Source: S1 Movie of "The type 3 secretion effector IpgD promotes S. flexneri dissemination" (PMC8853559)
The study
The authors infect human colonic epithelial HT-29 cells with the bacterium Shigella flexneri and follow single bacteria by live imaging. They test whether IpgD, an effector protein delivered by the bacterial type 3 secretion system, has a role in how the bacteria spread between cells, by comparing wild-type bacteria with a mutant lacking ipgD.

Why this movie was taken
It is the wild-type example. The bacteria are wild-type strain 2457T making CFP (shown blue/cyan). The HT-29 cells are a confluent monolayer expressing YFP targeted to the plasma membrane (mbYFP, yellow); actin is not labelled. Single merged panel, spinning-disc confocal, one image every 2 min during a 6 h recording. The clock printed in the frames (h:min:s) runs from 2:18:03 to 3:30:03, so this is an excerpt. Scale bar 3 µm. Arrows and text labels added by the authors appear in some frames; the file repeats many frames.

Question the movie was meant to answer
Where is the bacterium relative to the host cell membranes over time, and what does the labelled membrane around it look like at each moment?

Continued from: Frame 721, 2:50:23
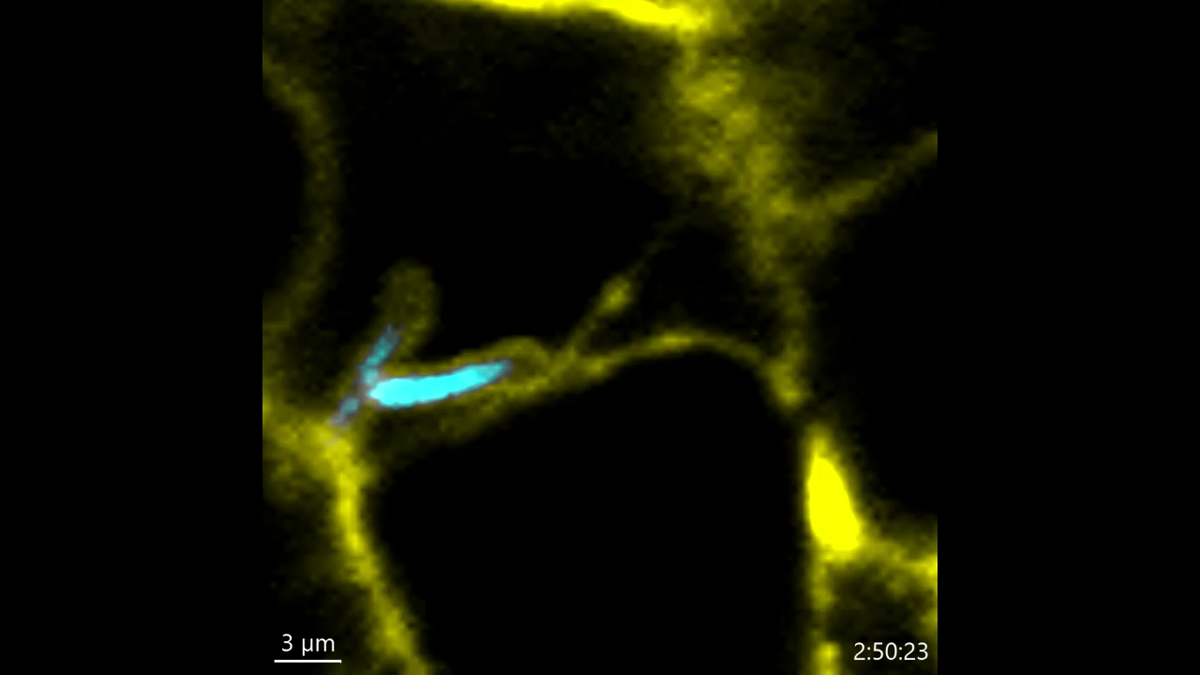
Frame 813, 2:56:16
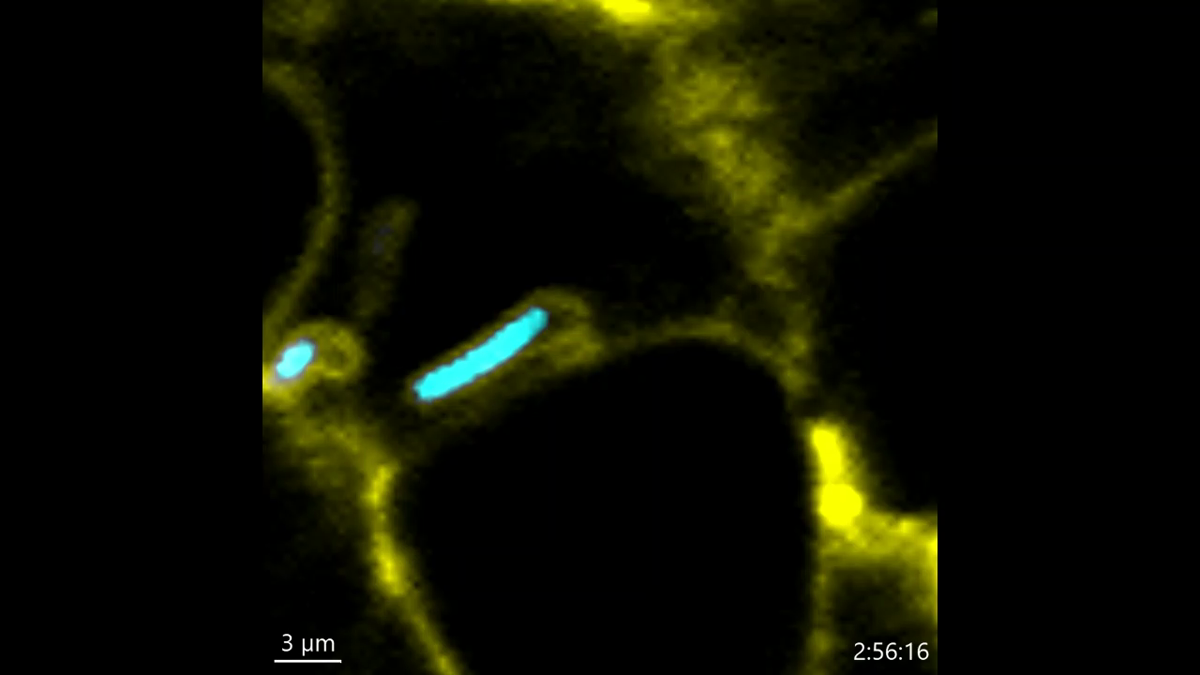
The first bacterium remains in a vacuole-like compartment on a thinning tether that may be near scission. The fine mbYFP thread persists at 2:53:19 without its bead, shortens to a faint segment by 2:54:48, and is undetectable by 2:56:16. The bead's contents may have drained along the tube, but defocus has probably hidden this tether before. The compartment retracts about 2 µm donor-ward, mostly by 2:53:19, then pivots. That fits residual tether tension or host-cell movement better than forward actin propulsion. About 2 µm of rear lumen remains; the front rim is faint, without clear rupture.

What I followed as a second rod is probably now two bacteria. At 2:53:19 two rods of about 3 µm form a V where one rod of about 6 µm had lain, suggesting division, although a third bacterium could have entered focus. At 2:54:48 the older sleeve holds faint CFP, and its base narrows into the border where the second rod has gone. By 2:56:16 the sleeve has moved away from that border, and a brighter bacterium lies there beside a rounded mbYFP loop. Both remain membrane-bound, so escape is not shown.

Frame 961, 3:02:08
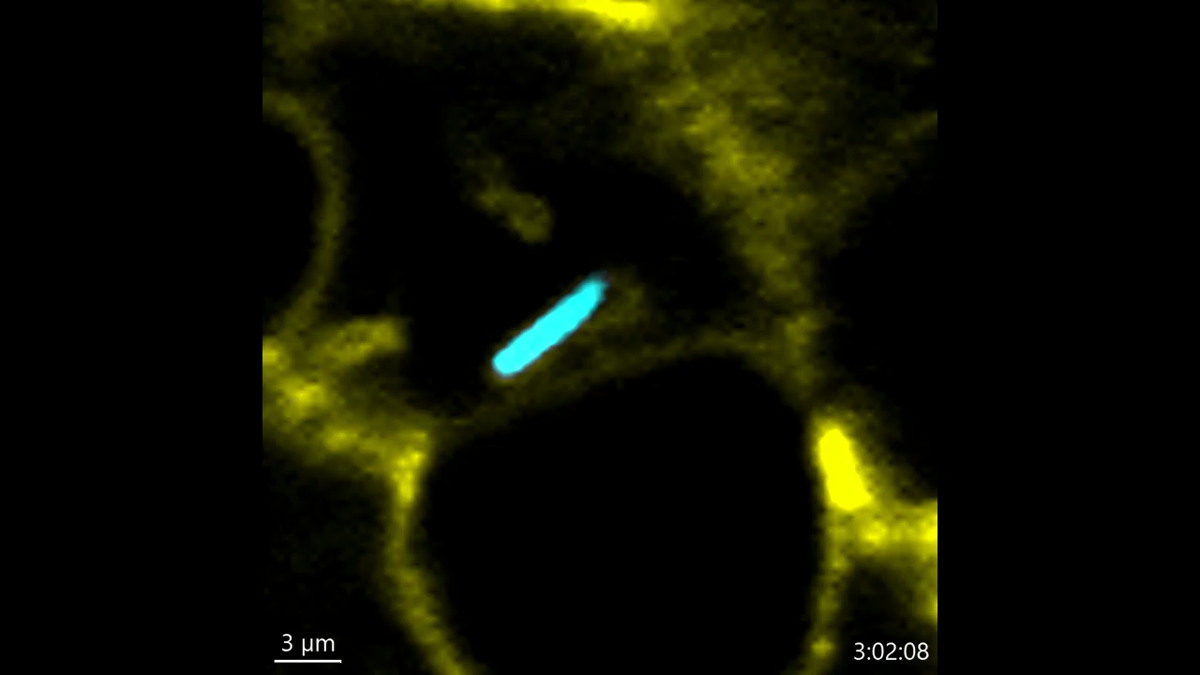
The first bacterium now probably sits in a sealed double-membrane vacuole. The authors label it "DMV" at 2:56:16, and no tether reappears afterwards, so scission has become the better reading. At 2:59:12 mbYFP still closes around about 2 µm of rear lumen. By 3:02:08 the rear is a diffuse patch and the flank away from the adjacent border is faint. Membrane signal over the rod itself is unchanged, however, so tilt or defocus is more likely than breakdown. The rod shifts less than 1 µm by 2:59:12, then about 3 µm donor-ward. Nearby contacts shift about 0.5–1.5 µm the same way, so host-cell movement explains part of this.

At the far border, the rounded loop was probably a tilted view of a sleeve: by 2:59:12 it is finger-like and contains the brighter rod. The older sleeve drifts about 6 µm across the recipient while rotating and compacting. It is not obviously free: at 3:00:40 a fine mbYFP thread runs about 5 µm from it back to the far border beside the finger-like sleeve. If the two rods are daughters of one bacterium, the sleeves may be two parts of one compartment drawn apart. Both bacteria then lose visible CFP, probably by leaving focus.

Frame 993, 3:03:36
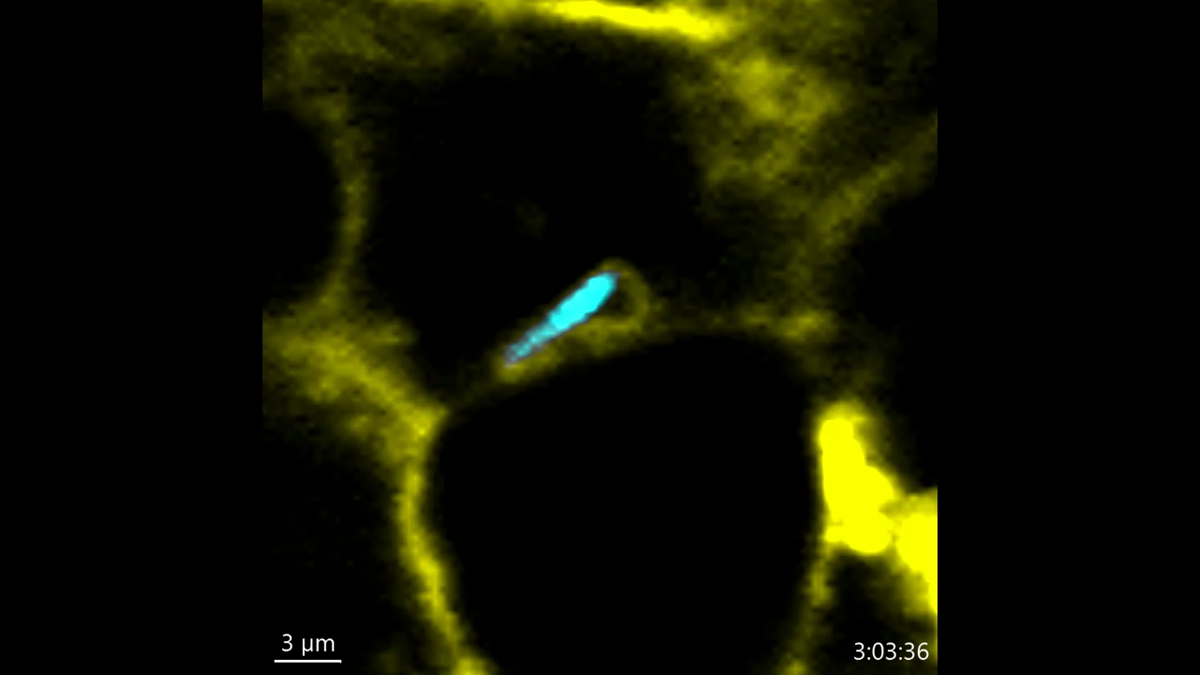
The first bacterium's vacuole is still intact, and its blurred rim at 3:02:08 was indeed probably caused by tilt or defocus. In 1.5 min mbYFP has resharpened into a rounded cap around 1–2 µm of rear lumen. It continues along both flanks toward the front, although the neighbouring border may add to the signal on the side it touches. CFP stays strong in the rear half but thins toward the front pole, probably because that end has dipped out of the focal plane.

The capsule has shifted less than 1 µm, so there is no sign of actin-driven movement in the cytosol. No separate tether is visible, though one running along the adjacent border would be hidden.

The older drifting sleeve has faded almost completely, and the finger-like sleeve has merged with the far border. Defocus is likely for both, so their fate remains unknown.

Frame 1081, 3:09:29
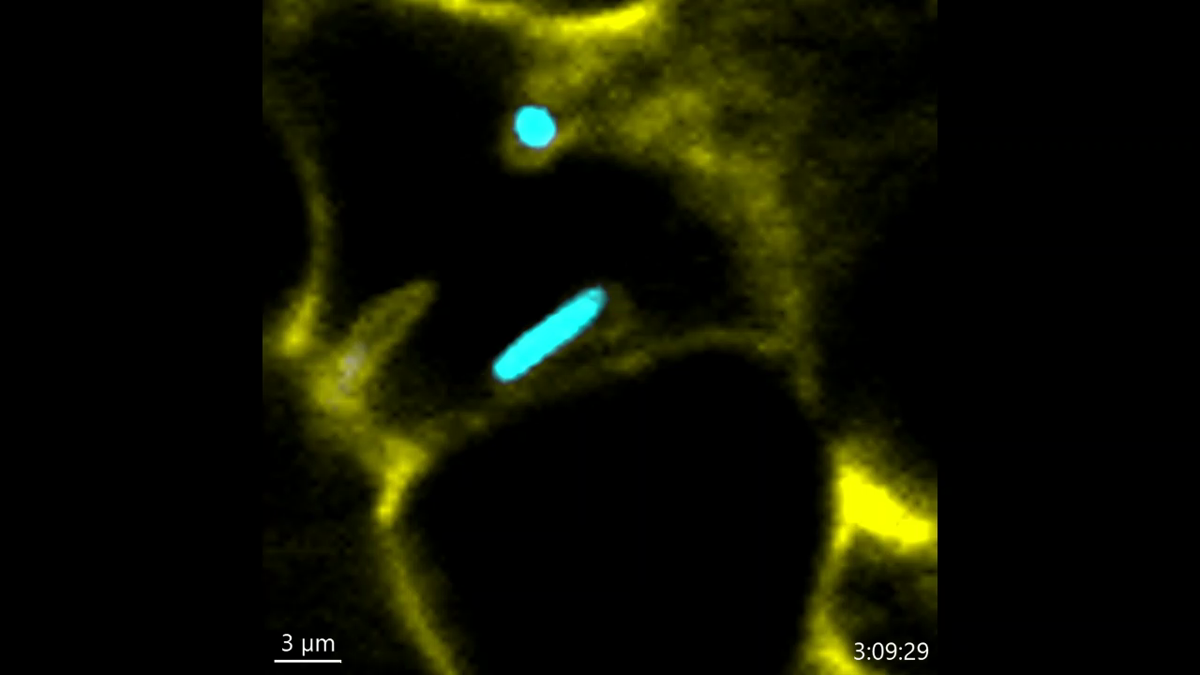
The first bacterium stays in place inside its vacuole, and whether the membrane is still closed can no longer be seen all round. mbYFP capped a small rear lumen until 3:06:33. By 3:09:29 that cap is a faint, diffuse patch and the flank away from the adjacent border has no clear outline, although CFP is sharp along the whole rod. A thinning or opening vacuole could look like this. However, membrane signal still overlies the rod well above the level over the cytosolic rod seen at the start, and a similar fading reversed before, so rupture is not established. The rod has moved only about 1 µm, giving no sign of actin-driven motility in the cytosol.

Another bacterium appears toward the donor side at 3:05:05. A small mbYFP-rimmed profile with faint CFP remains at 3:06:33, and by 3:09:29 a bright round CFP profile lies nearby, partly rimmed by mbYFP. This is probably a rod seen end-on in a membrane-bound compartment, but its identity is uncertain. At the far border, the finger-like sleeve reappears with faint CFP at its base, supporting earlier defocus over membrane loss.

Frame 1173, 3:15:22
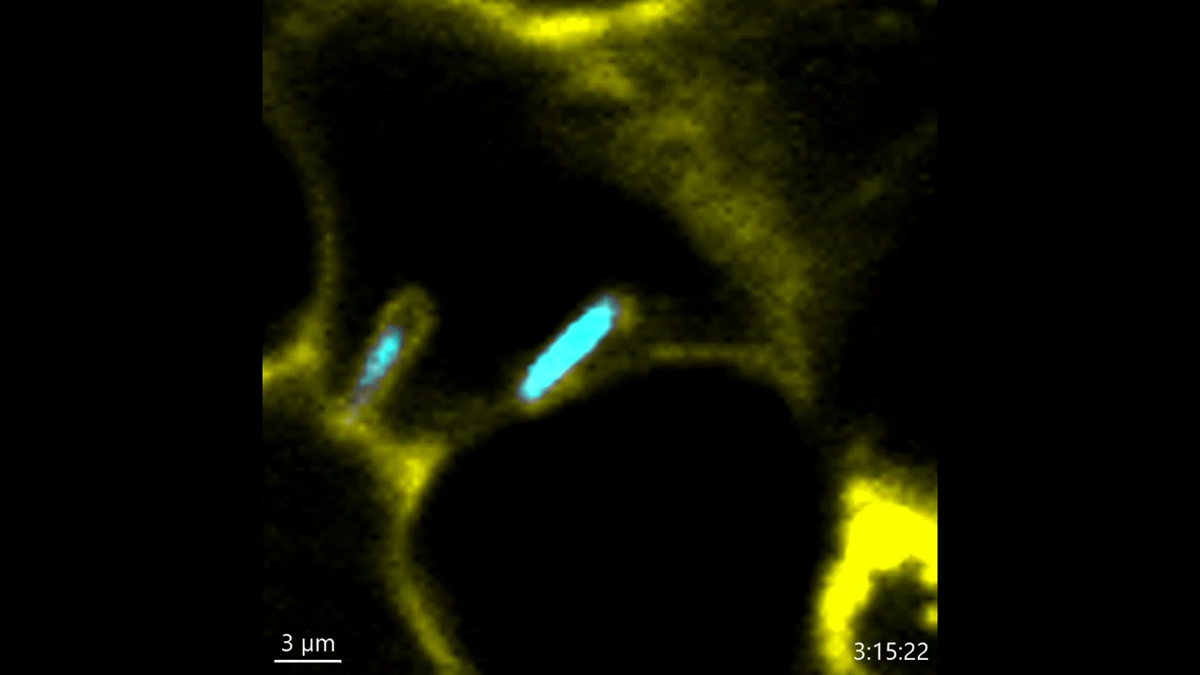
The first bacterium remains at least partly membrane-bound, so the faint outline at 3:09:29 did not mark its release. A compact mbYFP cap has returned at its rear pole, and signal also follows the flank beside the adjacent border, although that border may contribute. The opposite flank is weaker and has no continuous outline, so a partly opened vacuole remains possible. The rear lumen, once 1–2 µm long, is now too small to resolve. The vacuole may have tightened around the rod, but tilt could also hide the space. The rod pivots back and forth and shifts about 1 µm, much like the nearby border, giving no sign of actin-driven motility in the cytosol.

At the far border, the finger-like sleeve leaves focus at 3:10:57, then returns. By 3:15:22 two mbYFP walls and a rounded end clearly enclose a CFP-positive rod and about 2 µm of lumen, so this bacterium has not escaped; its connection at the border is unresolved. The end-on bacterium disappears by 3:10:57, fate unknown.

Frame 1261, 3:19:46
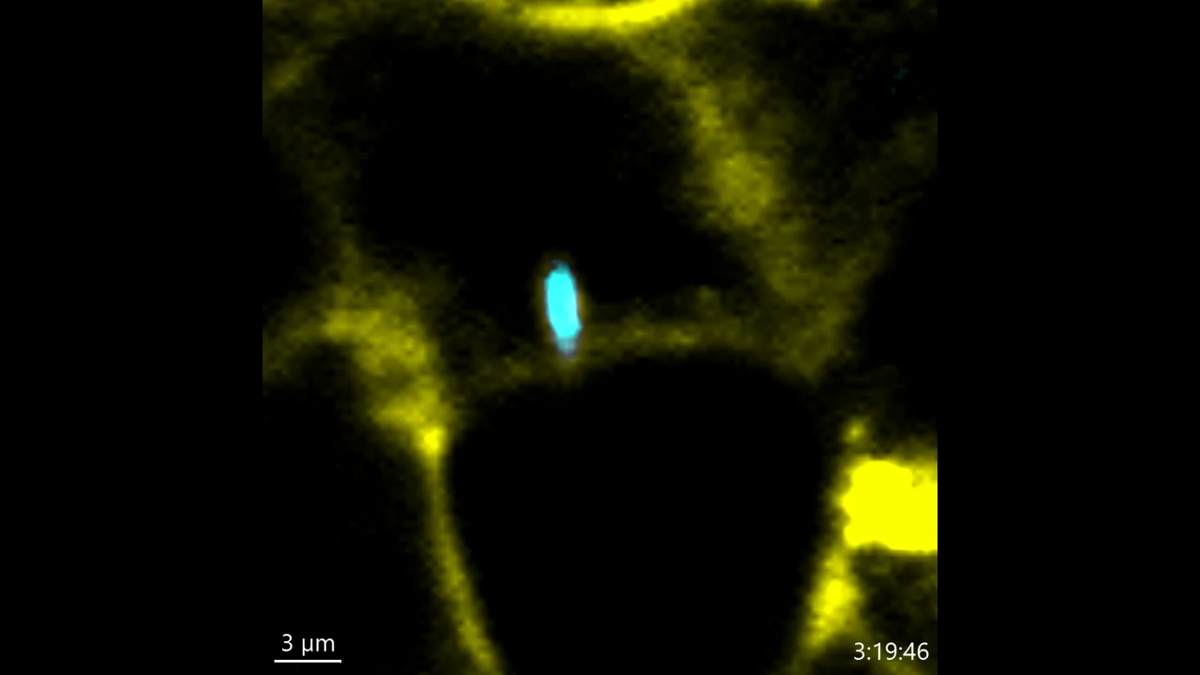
The first bacterium is still wrapped in membrane while its free end swings round, so escape is not established. The mbYFP cap at the rear pole fades by 3:16:50 and cannot be made out at 3:18:18, when a brief opening at that pole would be possible. By 3:19:46 a thin rim again hugs both flanks and, more faintly, the rear pole, as expected for a tightly fitting vacuole, although membrane remnants cannot be excluded. The rod's apparent length falls from about 6 to 4 µm, so tilt could also have hidden the cap. It rotates roughly 50°, mostly by 3:18:18, with its front pole staying close to the adjacent border. This pivoting, with a net shift of about 2 µm that matches the movement of nearby contacts, fits host-cell movement and a local attachment better than sustained actin-driven motility.

At the far border, mbYFP still encloses the dimming rod at 3:18:18. Both are then lost as the border rearranges, probably through defocus. Beyond the diffuse contact, probably in the donor cell, another rod appears briefly at 3:18:18 without a visible mbYFP outline, so it could be cytosolic.

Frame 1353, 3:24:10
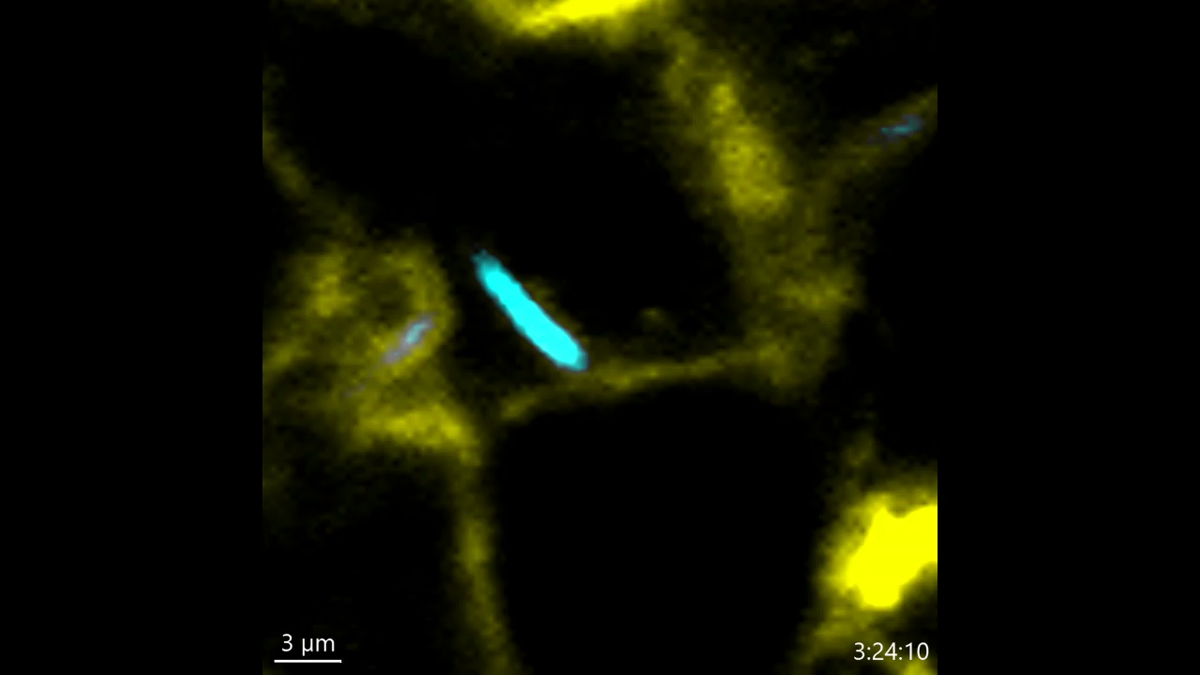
The first bacterium keeps turning inside its membrane, which is now thin and patchy but not clearly open. The rod continues in the same sense as before, about 40° further by 3:21:15. Since 3:15:22 its free rear pole has therefore swung through nearly 90°, from the donor side to the far-border side, while the other pole stays near the adjacent border. That looks like pivoting about a local attachment, not sustained actin-driven travel.

Until 3:22:43 an mbYFP rim hugs the free pole and one flank, where it swells into a small patch. By 3:24:10 the rim is faint at that pole and on the opposite flank, leaving patches along one side. The rod meanwhile lengthens from about 5 to 7 µm in 1.5 min, too fast for growth, so it has tilted into the focal plane and membrane above and below it would drop out of view. mbYFP over the rod is reduced but still well above that over the cytosolic rods seen earlier. Opening could be starting, since type 3 secretion is known to be needed for escape (PMC4236203), but it is not shown.

At the far border, dim CFP reappears within looped mbYFP, probably the bacterium lost earlier and still membrane-bound.

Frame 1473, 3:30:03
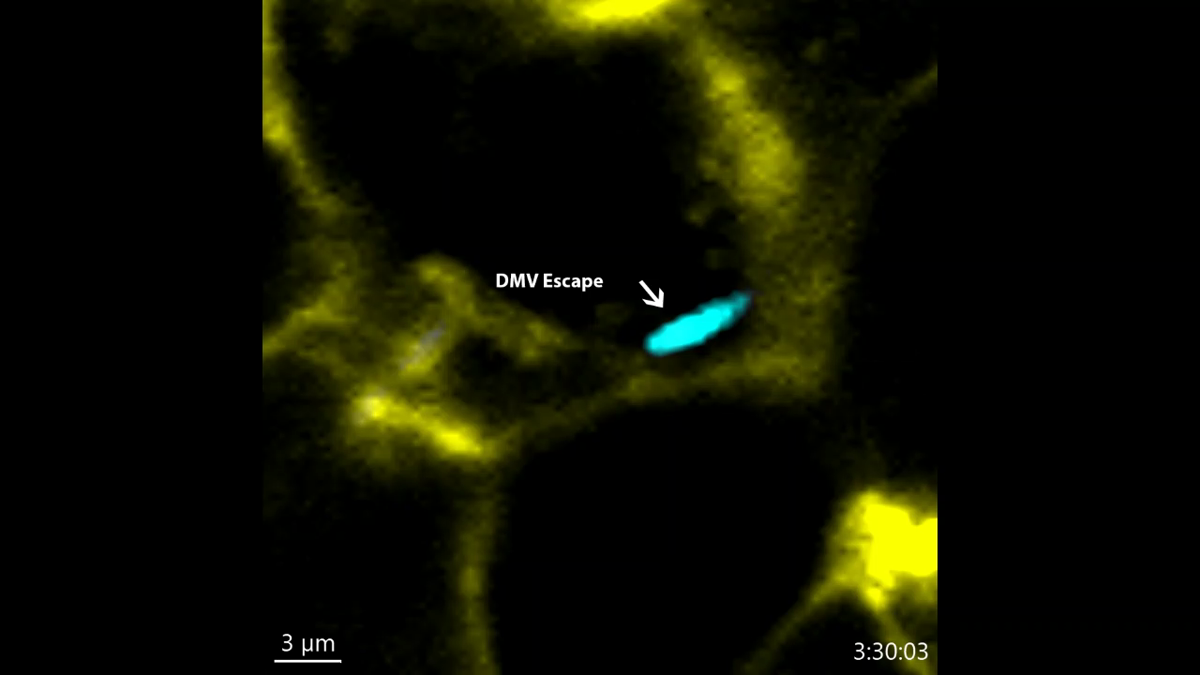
The first bacterium has probably broken out of its double-membrane vacuole and entered the recipient's cytosol, the escape the authors mark as "DMV Escape". At 3:27:07 faint mbYFP edges both flanks and the pole away from the adjacent border, and at 3:28:35 membrane still follows one flank and overlies the rod. By 3:30:03 the rod has jumped about 6–7 µm toward the donor-side contact and turned roughly 60°, with no visible outline. Membrane signal over it has fallen about eightfold, to nearly the level over a cytosolic rod. An mbYFP band stays along much of the path where it had lain, probably the abandoned vacuole membrane.

Nearby borders moved only about 0.2 µm, so renewed actin-based motility is likely, though actin is unlabelled. The rod had reached nearly 9 µm at 3:28:35 but is about 5 µm afterwards, so either it tilted or one daughter of a dividing bacterium left. Another bacterium lies in the donor-side contact at 3:27:07 and one lies beyond that contact at 3:28:35, absent from view at 3:30:03, so identity is not absolute.

The bacterium at the far border remains dim between mbYFP walls, without clear escape. IpgD's role needs the mutant comparison.

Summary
*Shigella* spreads between HT-29 cells by pushing a double-layered protrusion into a neighbour, becoming enclosed there and then breaking out. At 2:18:03 a rod lay in the donor cell without a visible mbYFP outline. By 2:21:00 a rod, probably the same one, headed a roughly 10 µm protrusion, and by 2:22:28 it had reached the recipient's far border. Actin-based motility probably drove this, although actin was unlabelled.

From 2:23:56 to 2:34:13 the tube collapsed into a tether, probably as its actin core disassembled, leaving the bacterium in a compact, vacuole-like protrusion. The tether could not be followed from 2:40:06 to 2:47:27, reappeared at 2:48:55 and was last seen at 2:54:48. The authors mark a double-membrane vacuole at 2:56:16.

The vacuole's rim then faded and returned repeatedly, probably through tilt and defocus, while mbYFP still overlay the rod until 3:28:35. By 3:30:03 the rod had moved 6–7 µm away from residual membrane, and the authors mark escape. The stages lasted about 35 min from protrusion to vacuole and 34 min from vacuole to escape, close to the wild-type averages of 36 and 31 min reported for this strain in HT-29 cells (PMC4236203). Another bacterium at the far border apparently remained membrane-bound.

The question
The movie answers it partly. The order is clear: donor cytosol (2:18:03), protrusion tip (2:21:00), tethered vacuole-like protrusion (2:34:13 to at least 2:54:48), probable sealed vacuole (from 2:56:16) and probable recipient cytosol (3:30:03). mbYFP appears successively as no outline, a two-walled tube, a capsule with a tether, a capsule without a visible tether, and finally no outline around the displaced rod.

Scission is inferred from a tether that had vanished before. Escape probably occurred between 3:28:35 and 3:30:03, when membrane signal over the rod fell about eightfold, but rupture was not captured, and sparse single-plane images leave bacterial identity uncertain. Donor and recipient membranes cannot be separated, and IpgD's role requires the mutant.

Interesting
1. The tether lasted about 30 min after the tube began to collapse and carried a bead at 2:50:23. Scission, rather than collapse, may be the slow step, and the bead could be trapped donor cytoplasm. In other work, dynamin 2 gathers at the neck as the tether is cut (PMC12165337). Persistence is fairly certain; the bead's contents are unknown. Donor-only cytosolic and membrane markers, with photobleaching of the capsule, could test continuity.

2. The enclosed rod advanced nearly 5 µm by 2:48:55, while surrounding contacts moved less than 0.5 µm. Donor actin retained in the capsule, or recipient cytoskeleton, may have moved it; *ipgB1* mutants are reported to resume actin-based motility inside such compartments (PMC8903249). Displacement is clear; the cause is a guess. Faster 3D imaging with actin labelled separately in donor and recipient cells would distinguish these.

3. Bacteria in one recipient followed different timetables: a sleeve persisted at 3:30:03 as the tracked rod apparently escaped. The second bacterium may have divided while enclosed, since two short rods replaced one long rod at 2:53:19 and a fine thread still joined the drifting sleeve to the far border at 3:00:40. Secretion activity or membrane geometry may differ. Confidence is moderate because rods left focus. A type 3 secretion activity reporter with a vacuole-rupture marker could test this.

